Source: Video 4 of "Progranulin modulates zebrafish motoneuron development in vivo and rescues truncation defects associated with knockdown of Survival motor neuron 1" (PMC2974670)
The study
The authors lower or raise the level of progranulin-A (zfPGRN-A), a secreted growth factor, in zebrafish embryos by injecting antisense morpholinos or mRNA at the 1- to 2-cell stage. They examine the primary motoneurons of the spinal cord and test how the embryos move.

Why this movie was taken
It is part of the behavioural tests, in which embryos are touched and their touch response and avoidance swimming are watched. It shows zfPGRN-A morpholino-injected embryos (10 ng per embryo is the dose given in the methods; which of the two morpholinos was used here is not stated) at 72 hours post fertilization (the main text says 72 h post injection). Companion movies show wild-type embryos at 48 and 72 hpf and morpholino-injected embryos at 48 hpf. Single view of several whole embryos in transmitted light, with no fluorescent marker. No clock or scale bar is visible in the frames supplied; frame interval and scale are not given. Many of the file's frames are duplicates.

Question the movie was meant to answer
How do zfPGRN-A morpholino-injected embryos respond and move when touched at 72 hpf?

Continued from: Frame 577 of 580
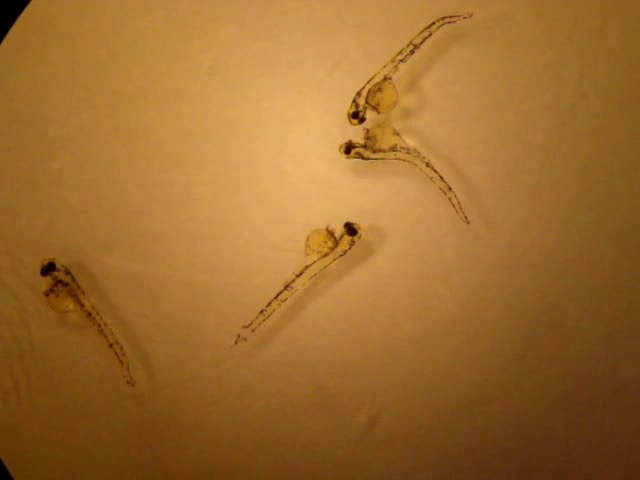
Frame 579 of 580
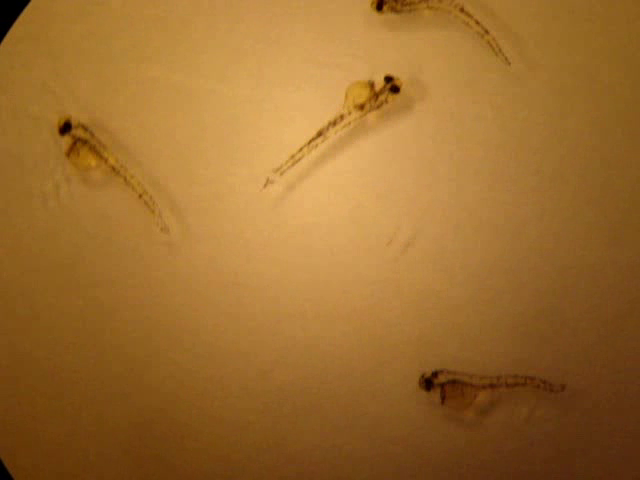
The whole dish, or the view of it, moves, and the embryos ride along without visible swimming. The released, arched and kinked-tail embryos, and debris near them, all shift by about the same amount in the same direction. On top of that, the three fish turn by small, differing angles, and the released embryo rolls so that both eyes show. Their trunks make no C-bend or S-shaped tail beat, so water sloshing past light, yolk-heavy bodies explains this better than axial muscle. The jolt happens in a single step, so a twitch during it could be missed.

The uppermost embryo has probably left the field with this shift, as its former position would now lie outside it. The embryo that appears beyond the group is therefore probably a fifth fish, previously out of view, although its identity cannot be proven. It too carries a large yolk.

A jolt can stimulate hair cells, but it is not a controlled touch. The arched embryo remains untested, and the three tail pinches still produced no visible escape, without showing where the pathway fails.

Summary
In a healthy fish, touch excites trigeminal or Rohon-Beard neurons, which drive hindbrain and spinal circuits. Motoneurons then make axial muscle bend the body and beat the tail. Here, development with progranulin-A knocked down precedes the test. No clock is given, so times are frame numbers.

Four embryos rest with bulky yolks, one with an arched trunk and one with a kinked tail (frame 1). The uppermost is pushed passively, then pinched by the tail; its trunk folds strongly beside nearly still forceps (132–139), and it stays put once free (150–223). The straight embryo bows as it is gripped (273), its head swings across the forceps (281–284), and it is carried off by its tail. It then sinks without visible tail beats (302–331), and all four rest in calm water (405–439). The kinked-tail embryo bends one way, the other way, then into a tight C while pinched (500–506), and does not swim after release (512–577). The arched embryo never receives a clear touch. The final shift moves the fish together, with the dish or view (579).

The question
When pinched at the tail, these embryos bend strongly but do not swim away. Alternating bends with the forceps still are unmistakable in the kinked-tail embryo (500–506) and probable in the other two (132–139, 273–284). So they are not paralysed, and complete loss of touch sensing is excluded for the kinked-tail embryo and unlikely for the other two. Light pushes and bracketing by the tips drew no response, and no escape followed release. In the companion movie, one wild-type fish at 72 hpf also rests until touched, but is gone from the field in the next distinct frame after a tip reaches its tail. The defect shown is therefore loss of effective escape swimming, with some motor output preserved. Weak or poorly sustained motoneuron drive would fit. Raised touch threshold, weak muscle, malformation, pinch injury and morpholino toxicity remain possible, and brief twitches after release could be missed. Control-morpholino fish and mRNA rescue at 72 hpf, tested identically, are needed; a companion movie shows co-injected fish swimming well at 48 hpf.

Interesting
1. The eyes and trunk are well pigmented, yet the yolks stay bulky and some bodies curve (1, 437, 579), unlike the slender, upright wild-type fish of the 72 hpf companion movie. Yolk use and axis growth may lag behind pigment-cell differentiation, or the embryos may be generally unwell. I am confident of the shapes, not the cause. Yolk area, body length, heartbeat and cell death could be compared with control-morpholino and rescued siblings.

2. The straight embryo's tail ends in a fine taper before the pinch (1, 262) but looks blunt and broken near the tip afterwards (331–580). The change persists as the body rolls, so crushing probably injured fin tissue and perhaps sensory endings. My confidence is moderate. Imaging before and after a soft-hair touch or a pinch, with a dead-cell dye, would test this.

3. The kinked-tail embryo's bends subside while its tail is still held (507–511) and do not restart on release. The circuit may start alternation but fail to sustain it, or the fish may tire, or a normal struggle may simply have ended. My confidence in the bends is high, in the explanation low. High-speed video, motor-nerve recording and direct muscle stimulation could separate these.

